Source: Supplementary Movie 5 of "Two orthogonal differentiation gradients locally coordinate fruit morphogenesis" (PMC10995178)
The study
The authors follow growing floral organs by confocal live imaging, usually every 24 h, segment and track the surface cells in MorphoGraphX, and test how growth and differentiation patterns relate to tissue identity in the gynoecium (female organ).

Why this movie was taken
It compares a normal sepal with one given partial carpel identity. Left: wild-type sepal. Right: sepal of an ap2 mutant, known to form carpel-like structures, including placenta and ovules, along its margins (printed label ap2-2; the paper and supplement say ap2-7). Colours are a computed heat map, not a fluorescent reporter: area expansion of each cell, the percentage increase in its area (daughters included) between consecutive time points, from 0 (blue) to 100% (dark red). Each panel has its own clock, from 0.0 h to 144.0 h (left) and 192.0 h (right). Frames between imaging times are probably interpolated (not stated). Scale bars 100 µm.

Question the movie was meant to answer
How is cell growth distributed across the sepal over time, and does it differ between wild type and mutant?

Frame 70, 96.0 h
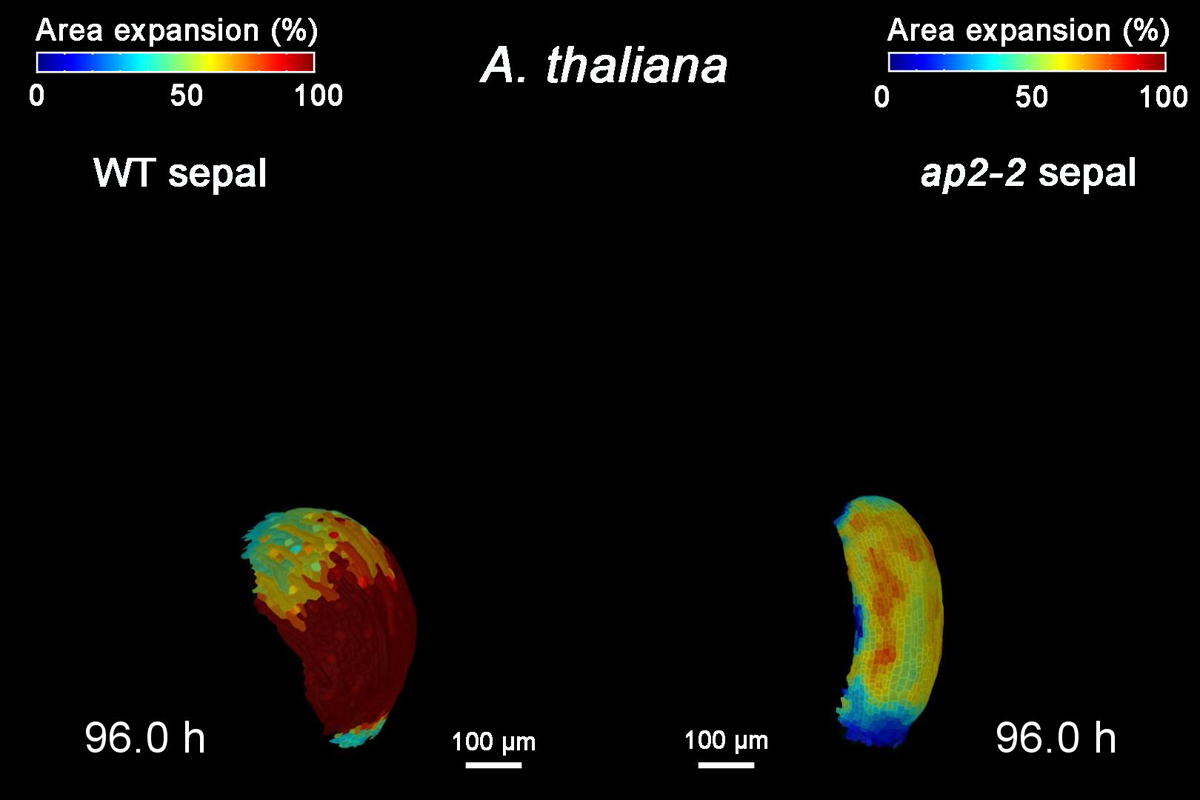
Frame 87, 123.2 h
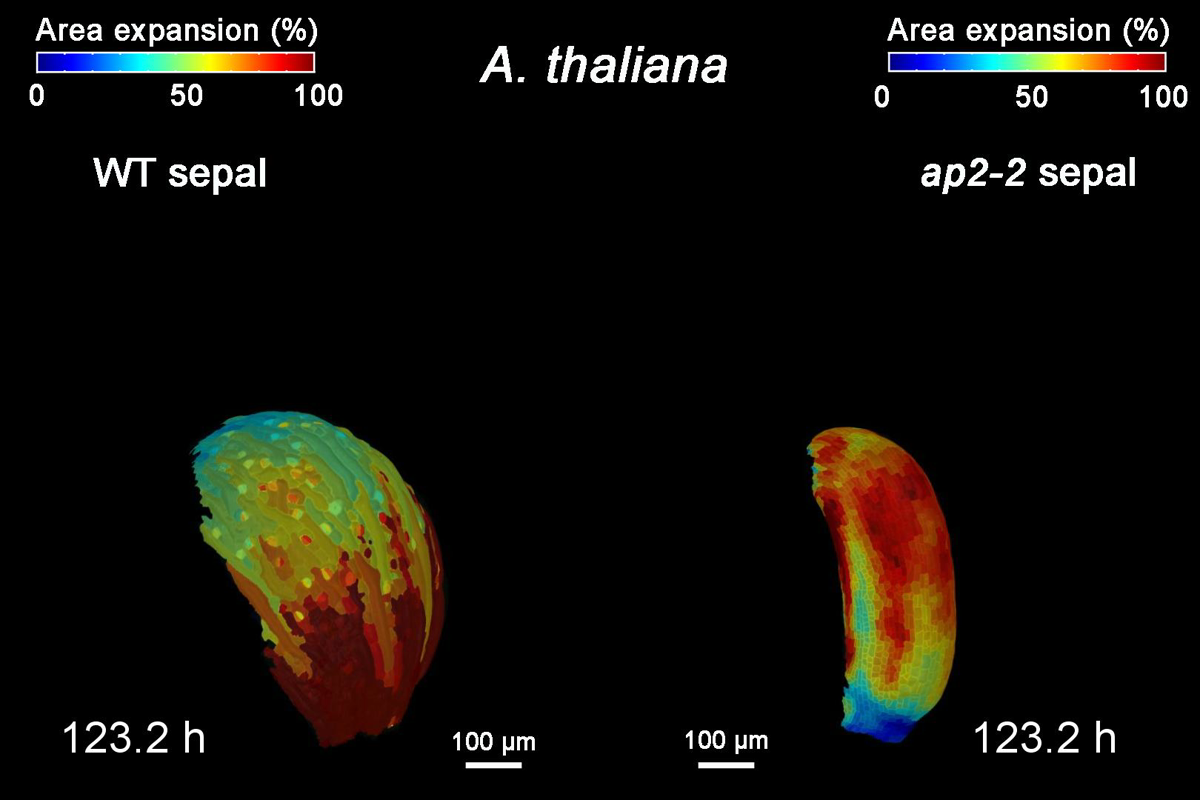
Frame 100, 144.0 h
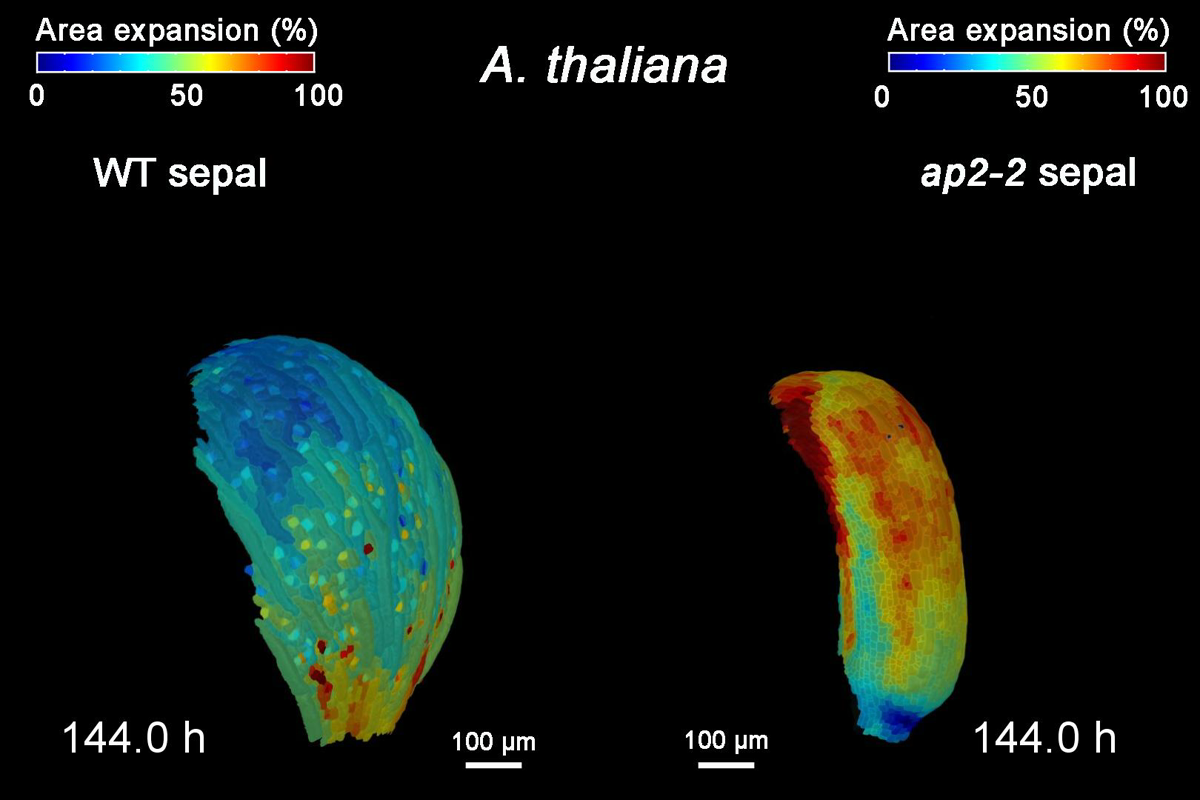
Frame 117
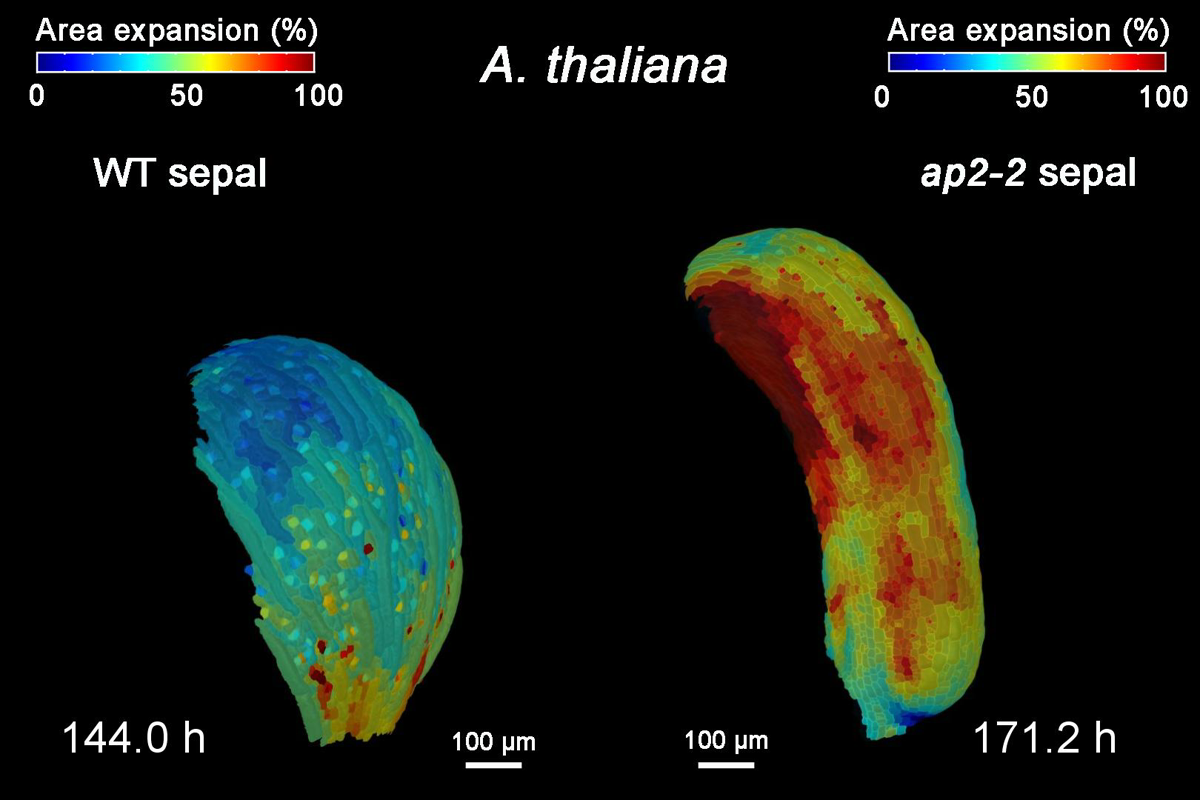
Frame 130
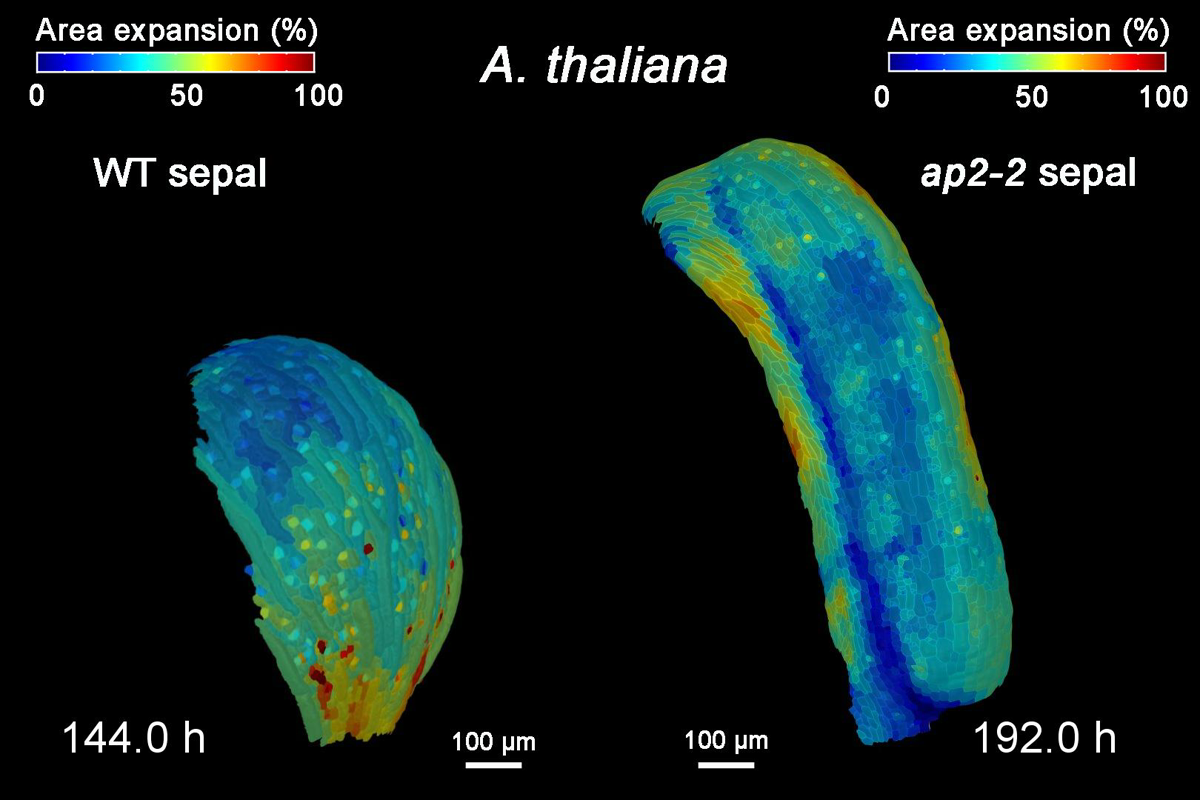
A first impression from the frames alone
The mutant blade's growth map partly inverts in one interval: the fastest patches become the slowest. Seen: at 168 h the upper centre and a lower-central strip grow at about 75-95%, while the tip and the opposite flank are slower (about 40-65%). At 192 h patches at the former fast sites are among the slowest of the blade (about 20-30%). The tip (about 40%) and the upper part of the flank (about 50-70%) now exceed them. The blended frames show the old fast patches overlapping the new slow ones. Inference: this is more than uniform slowing. Cells may pass through a burst of expansion and then stop, so early bursters finish first, or tissue stress may hold back regions that have just overgrown. Important alternative: an error in cell area at the 168 h image would make rates before and after it anticorrelated.

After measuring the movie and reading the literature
Growth-map flip is mainly an edge effect
In the last day of this movie the mutant sepal's visible edge and tip overtake its centre in measured growth, but the fastest patches do not become the slowest, and the swing at the edge is about the size that a roughly 10% error in cell area on one imaging day would create.

The decisive test, clone growth across 144-192 h or a re-meshed 168 h surface, cannot be run on the movie, so the cause below is inferred, and from one sepal.

The ap2 sepal slows sharply in its last imaged day: the blade median falls from 71% to 35% area increase. Does it also turn its growth map over? Only in part. Upper centre and lower-central strip fall from about 75% to 30%, while tip and right flank fall from 57-67% to about 40% and overtake them. In 13 of 13 height bands the right edge is slower than the centre at 168 h, and in 13 of 13 it is faster at 192 h. But the left margin stays fast and the base slow, so the whole-blade correlation is near zero (rho 0.09).

The patch-level claim fails. Tissue fastest at 168 h falls among the slowest at 192 h as often as chance predicts (20%), and less often (9%) in the face-on area. The negative correlation on the right-hand blade (rho -0.50) shrinks to -0.05 once the outer 40 pixels are removed. The blended frames cannot show more, because cell outlines do not coincide in the morph.

The edge swing is symmetrical: log contrast with the centre is -0.093, then +0.097, summing to +0.004, and anticorrelated band by band (r -0.65; earlier pairs -0.02 to 0.70). Two-day growth, which cancels the 168 h area, is flat at 2.23 to 2.39-fold. An area about 8-12% too small on the oblique flank in the 168 h image would do this. The component maps put the 9 DAI edge deficit in the foreshortened direction (by eye). This is the error the first reader named, and I think it the likeliest cause (about 50%).

Several measurements go against it. The edge was drifting down already, negative in 12 of 13 bands at 144 h, and the tip was below the centre in every earlier interval. The mediolateral map shows no clear edge rebound. MorphoGraphX validation found under 2% view-angle error at 30 degrees. A real lag of flank and tip behind the centre (about 35%) remains open; the tip part has support in the longitudinal map and published profile.

Patch-by-patch bursts and stress braking have no support here. Earlier interval pairs in this sepal are positive in 6 of 6. Real inversions do occur: the wild-type sepal tip in this movie goes from fastest to slowest, which is known tip-first arrest (PMC9931181). Fig. 5e prints both maps and Fig. 5g the tip reversal; the passages read do not discuss it.

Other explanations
1. Real lag: flank and tip run behind the centre and end with equal 48 h growth (about 35%). FOR: gradual edge drift before 168 h; upper centre slightly fast at 120 h (84-85% vs about 65-80% lower down); tip excess at 192 h also in the longitudinal map (Supp. Fig. 7e) and in the paper's length profile (Fig. 5g); the right flank differs in cell type, with many large cells (Fig. 5f). AGAINST: near-exact cancellation of the edge swing, band by band.
2. Early bursters stop first, patch by patch (about 7%). AGAINST: chance overlap of fastest and later-slowest areas; face-on rho -0.05. A lineage test could not be run.
3. Tissue stress restrains overgrown regions (about 3%). No stress or microtubule data; same objections.
4. Movie display effect alone (about 5%). The keyframe maps in Fig. 5e show the same pattern, and the edge swing appears without registration; the cell-level overlap in the blends is a display effect.

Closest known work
PMC10995178 (source, opened): same maps and tip profile; left over: the centre-edge reversal is not discussed.
PMC9931181 (sepal review, opened in passages): nearest. The WT sepal tip is first fastest, then slowest, as arrest moves to the base; it also reviews growth variation that averages out over time to near-uniform cumulative growth (Tauriello 2015, Hong 2016, not opened). Differs: WT, tip-base axis or single cells. Left as new only if real: a centre-outward order of slowing in one ap2 sepal.
PMC5769632 (Tsugawa 2017, opened in passages): WT sepal clones switch from negative to positive size-growth correlation. Differs: size against growth, not one interval's growth against the next.
PMC4421794 (MorphoGraphX, opened in passages): view-angle error <2% at about 30 degrees; speaks against the artefact reading.

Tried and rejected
Block matching and correlation of cell outlines between 168 and 192 h: no match, so no lineage-level test. Earlier registrations discarded: cropped tip, wrong step at frame 115-116. Projected dilation of the morph as an independent growth estimate: rho only 0.15 with the 192 h map and 0.23 with the 168 h map, so it confirms neither. The methods can find persistence (ap2 0.63-0.85) and inversion (NPA, WT sepal tip). WT sepal and left margin saturate above 100%, so values there are lower bounds. Some NPA keyframes were one frame late and partly cross-faded. crc-1 spt-12 swings organ-wide from about 50 to 85% in one day; cause unknown. One edge-profile script failed on a variable name and was rerun.

